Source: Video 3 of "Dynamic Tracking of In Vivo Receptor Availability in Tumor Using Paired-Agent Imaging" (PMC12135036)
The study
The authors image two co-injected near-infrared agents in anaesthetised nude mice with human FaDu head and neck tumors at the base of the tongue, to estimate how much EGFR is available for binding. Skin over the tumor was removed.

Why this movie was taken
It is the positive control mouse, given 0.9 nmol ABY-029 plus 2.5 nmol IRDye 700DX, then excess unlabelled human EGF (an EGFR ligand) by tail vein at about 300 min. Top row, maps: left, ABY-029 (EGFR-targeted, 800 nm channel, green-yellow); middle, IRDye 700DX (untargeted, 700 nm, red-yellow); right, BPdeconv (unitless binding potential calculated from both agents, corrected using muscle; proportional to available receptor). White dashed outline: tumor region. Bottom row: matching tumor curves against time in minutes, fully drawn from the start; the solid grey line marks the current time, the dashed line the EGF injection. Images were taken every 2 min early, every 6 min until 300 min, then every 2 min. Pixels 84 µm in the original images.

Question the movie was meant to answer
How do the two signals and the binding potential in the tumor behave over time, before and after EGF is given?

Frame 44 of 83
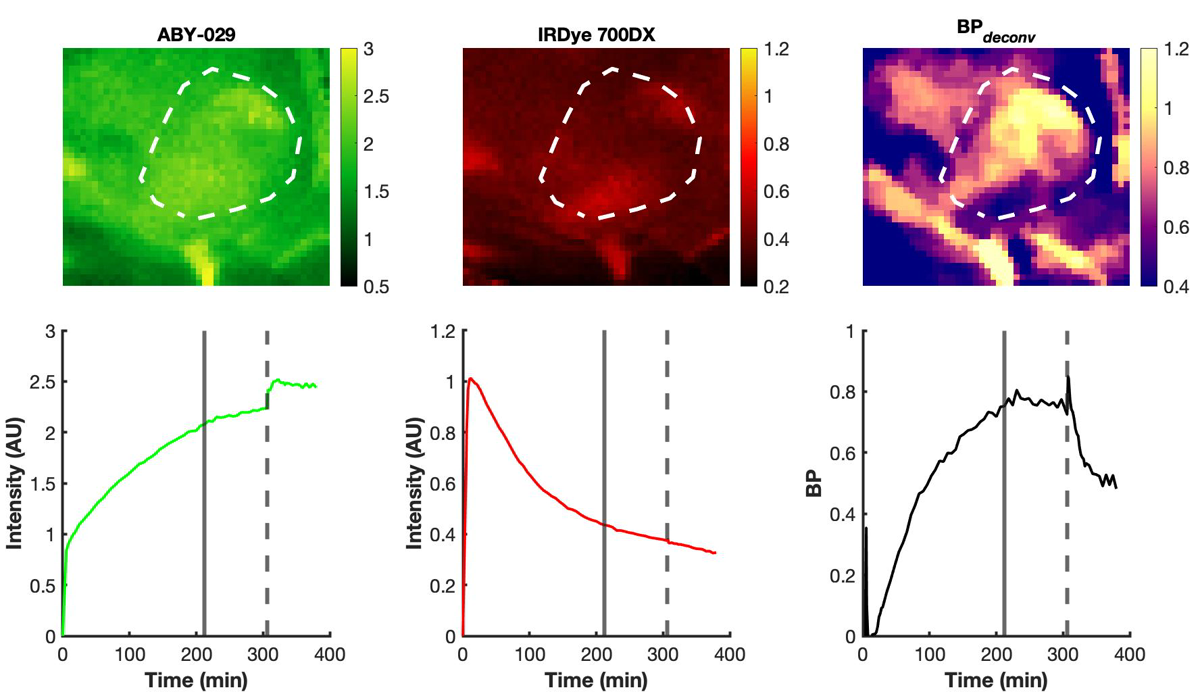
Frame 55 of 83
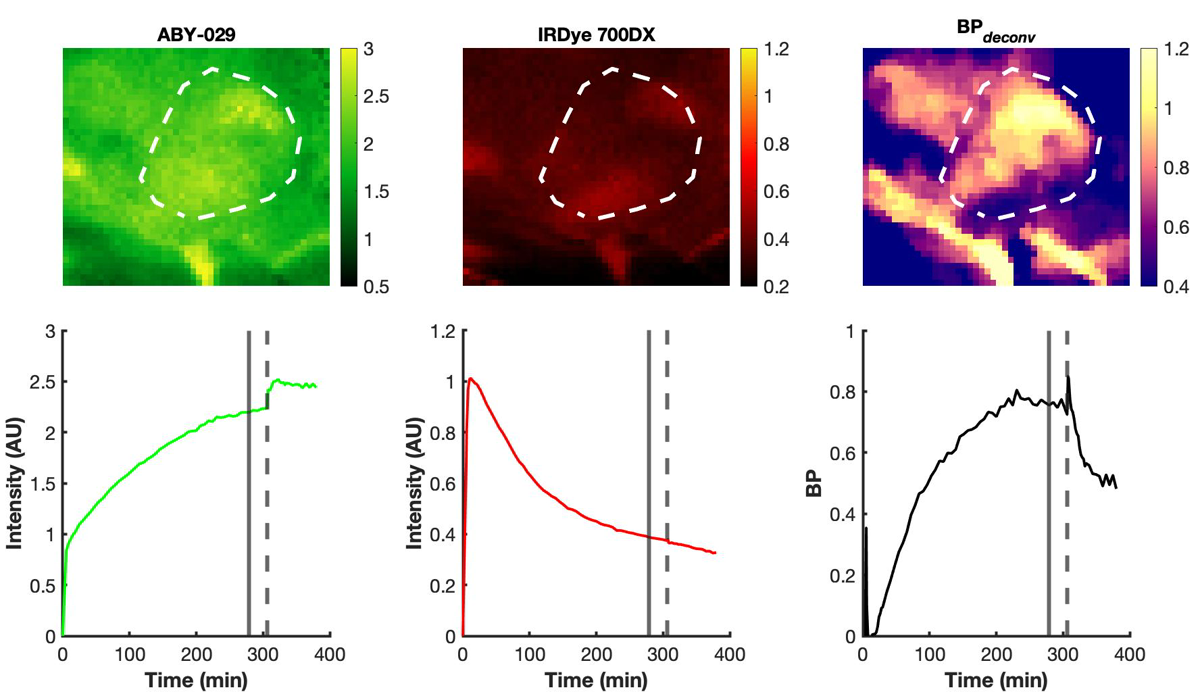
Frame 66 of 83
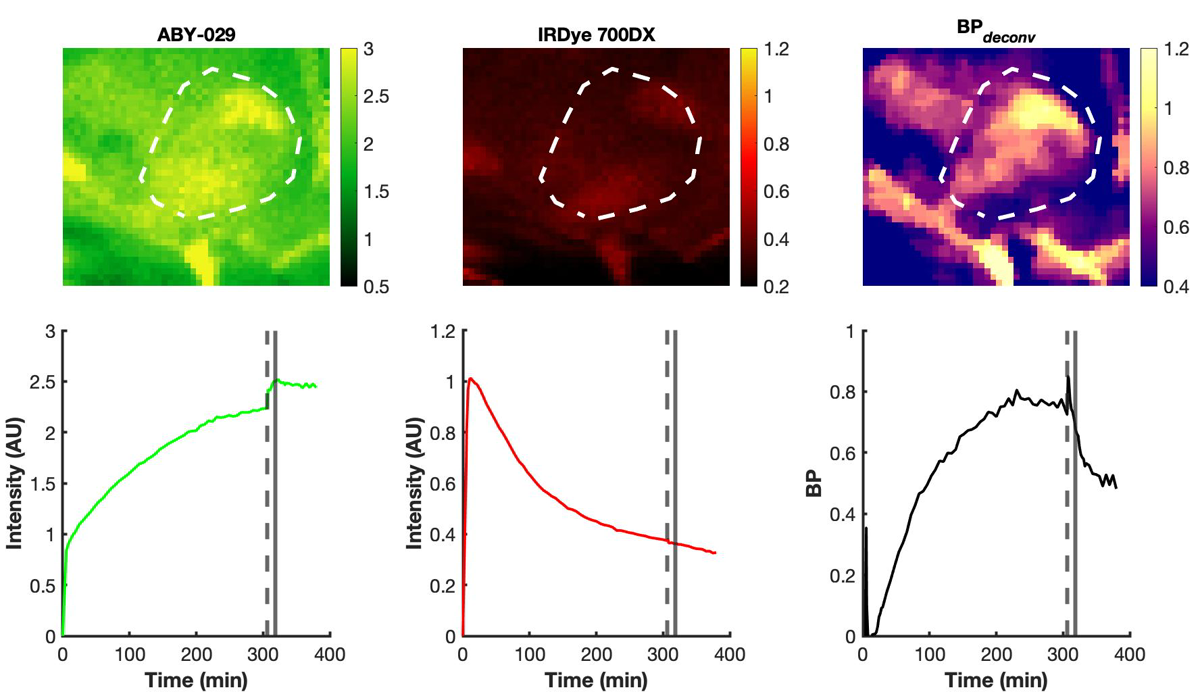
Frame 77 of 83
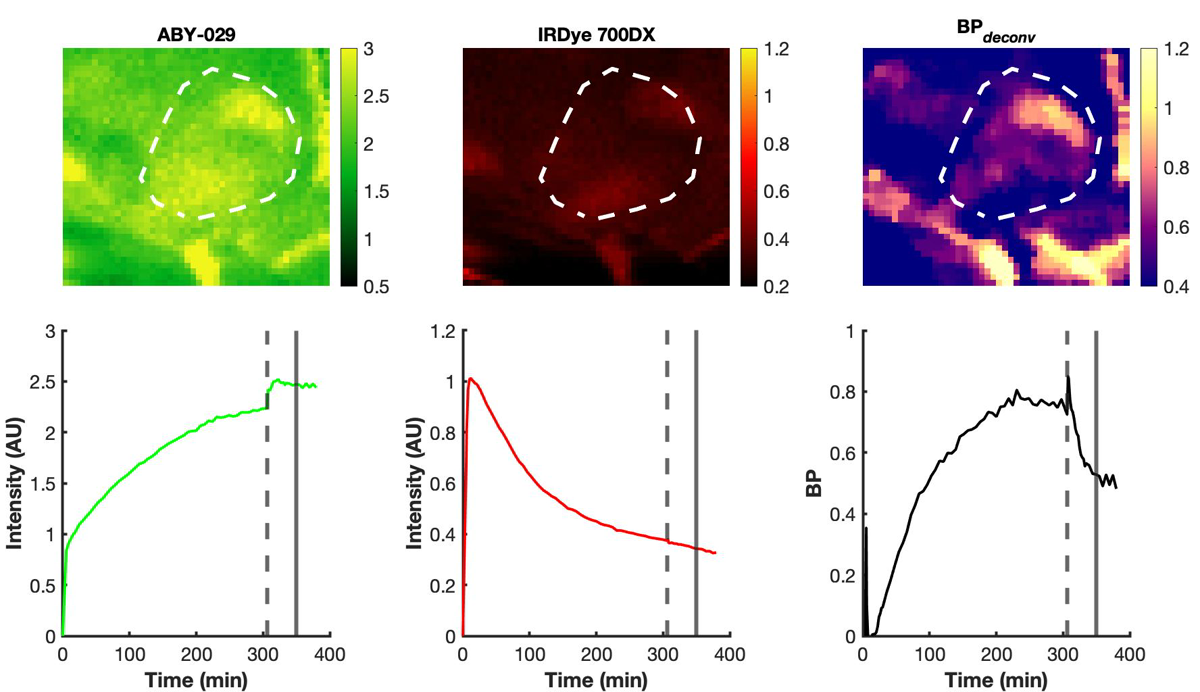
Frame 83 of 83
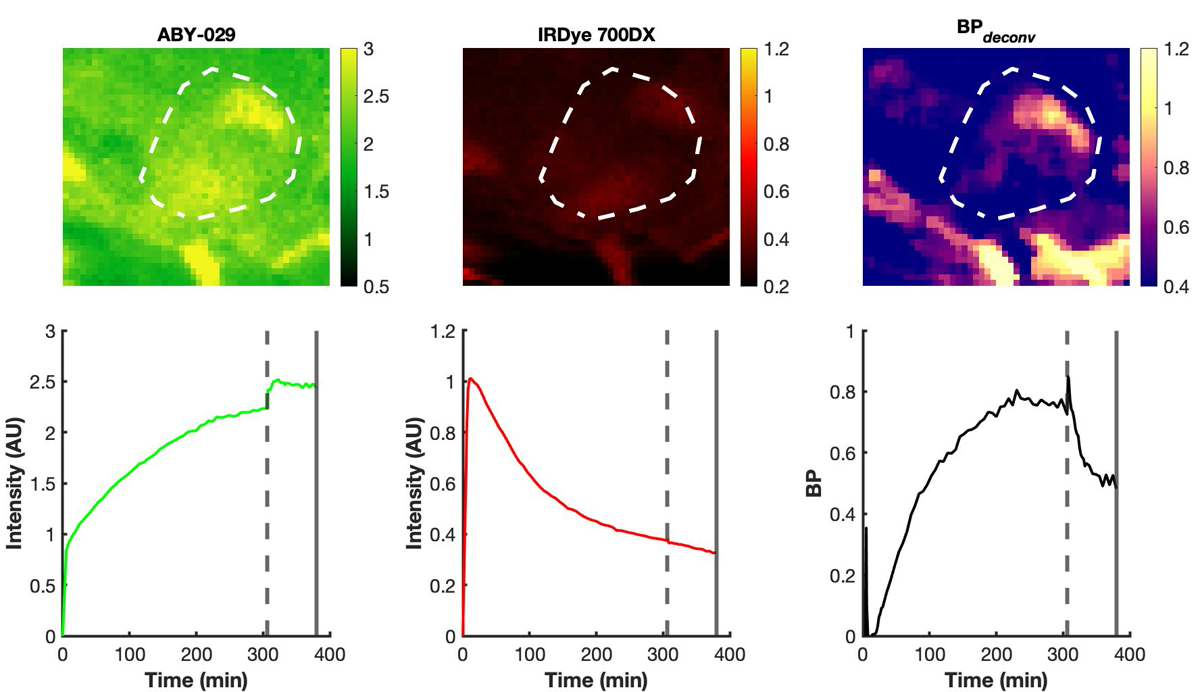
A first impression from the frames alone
Raw ABY-029 to IRDye 700DX ratio rises after EGF while binding potential falls by about a third. Seen: the scaled tumor signals go from about 2.23 and 0.37 before EGF to about 2.45 and 0.33 at the end, so their simple ratio rises from about 6 to over 7, while BPdeconv falls from about 0.75 to 0.5. The sign of the answer therefore depends on the deconvolution and muscle correction. If muscle also takes up the second ABY-029 pulse, the correction alone could lower BP in the tumor (inference). A true loss of available EGFR remains plausible, and the central tumor does lose some ABY-029 late, but the two contributions are not separated here.

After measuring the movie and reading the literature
EGF receptor readout falls while raw ratio rises
After EGF was injected, the simple tumor ratio of receptor-seeking dye to control dye went up by about a quarter while the calculated receptor availability went down by about a third, so the direction depends on a correction taken from leg muscle; modelling suggests that the fall is probably part real receptor block and part dye returning from the rest of the body.

The decisive test, a small ABY-029 dose without EGF plus a plasma curve, is not available, so the cause below is modelled, not seen.

EGF should displace the EGFR-seeking agent ABY-029 from tumor cells. Instead the tumor gets brighter in ABY-029 while binding potential drops. The first reader noticed that even the plain ratio to the control dye moves opposite to binding potential. That is right: from 295 to 370 min the ratio goes from 5.85 to 7.41 and BPdeconv from 0.765 to 0.506, in 99% of tumor pixels. It holds in 2 of 2 blocked movies; in 1 of 1 vehicle movie BP stays flat.

The link is the muscle correction, which by implication rose 48%, more than the tumor ratio. Frozen, it would give a rising BP. Freezing is not fair, however, because ABY-029 really enters tissue a second time: muscle rises too. The authors propose release from EGFR around the body.

How much is receptor loss? Binding constants fitted before injection give a best later binding rate of 0.45 of baseline here, 0.475 in the test mouse and 0.875 in vehicle. A fuller simulation of the authors' deconvolution, calibrated to each movie, gives 0.35-0.41, 0.47-0.57 and 1.10. Both favour real, partial block in 2 of 2 blocked mice.

But the same simulation with receptors unchanged still lets BP fall, because newly arrived tracer needs hours to equilibrate: about half of the fall in both blocked mice. The simpler fit gives only a fifth to a quarter. I therefore claim a fifth to a half, no more. An uncalibrated version could explain everything without receptor loss if muscle received 1.5 times the tumor's share; after calibration that version fits 4-9 times worse, so it is disfavoured, though the model fit is imperfect (residual 0.06-0.08).

Other evidence is mixed. Ratiometric BP averages -0.08 after EGF at 0.9 nmol, which receptor loss cannot give, but some vehicle mice are negative too. BP falls by a similar fraction in unidentified tissue outside the outline. The movie's BP is higher than its group mean in Table S2, for reasons I could not find.

The ingredients are in the paper; the opposite signs, the split and the constant-receptor alternative are not. A blocker that raises free tracer and masks its own effect is known from yohimbine PET (PMC5700124), so this is a new case of a known kind.

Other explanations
(1) Only true receptor occupancy, correction faithful (about 0.12). For: absent in vehicle; a real second input does need correcting. Against: constant receptors still give a fall; BPratio in the 0.9 nmol EGF group ends at -0.08 +/- 0.1 and its mean decrease exceeds 100%, which receptor loss alone cannot give. But BPratio is also negative in some vehicle mice, so that offset is not caused by blocking.
(2) Only model or delivery effect, receptors unchanged (about 0.12). For: the uncalibrated simulation matches this mouse with constant receptors if muscle gets 1.5 times the tumor's share (ABY +13%, BP -34%); the BP spike at frame 60 (0.76 -> 0.88 in tumor, 0.73 -> 0.85 outside) shows field and muscle out of step. Against: after calibration this version fits 4-9 times worse than reduced binding in 2 of 2 blocked movies (cost 0.32-0.34 against 0.07-0.08; 0.28-0.33 against 0.03-0.06), and constant receptors with an equal input fit far worse (2.1; 1.0-1.2). An in-field low-BP strip has its ratio up 46%, close to the implied correction, but is dim and near the display floor.
(3) Imaging, bleaching or motion artefact (about 0.04). For: ABY jumps 8% across much of the field at frame 60. Against: no lasting 700DX jump; absent in vehicle; repeats in the test mouse.
(4) EGFR internalisation after EGF: not separable, and also a loss of available EGFR; unlabelled Z03115 gives the same pattern.

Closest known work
Nearest: PMC5700124 (opened, passages): unlabelled yohimbine failed to lower PET accumulation because it raised free tracer in plasma; corrected BP fell 50-60%. Same masking of a block by increased free input; differs in brain PET, plasma-protein displacement and no muscle reference. Left as new here: for dynamic tumor paired-agent imaging, the opposite signs of raw ratio and BP, and an estimate of how much of the fall a second input alone could cause.
PMC12135036 (source, opened): same raw curves; does not separate causes.
PMC11954597 (opened, passages; same group): input differences ignored give a 691% BP error; lists limits of reference-tissue deconvolution; no blocking or second input in the passages read.
PMC7532673 (opened, passages): EGFR availability with leg-muscle correction; cetuximab 24 h before tracer, so no mid-scan input.
PMC6494909, PMC5646733 (abstract openings only): blocker or co-injected ligand changes liver uptake and tumor accumulation; not BP.
PMC6013418 (paired-agent signal correction): could not be opened.

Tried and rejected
Digitising or display error: curves and decoded maps agree. Tikhonov value: constant-receptor fall persists from 0.001 to 0.1, tested in one setting. Drift: vehicle is flat. Freezing the correction as a fair test (first reader's proposal): rejected, as a real second input must be corrected; it shows dependence, not error. Constant receptors with a mismatched muscle surge: matched in the uncalibrated simulation but fits worse after calibration. Vessel pixels as a blood curve: 63% saturated. Median correction outside the outline: no value returned, not used. The remark that the central tumor loses ABY late holds only relative to the post-EGF peak (2.57 -> 2.46); it stays 7% above pre-EGF.

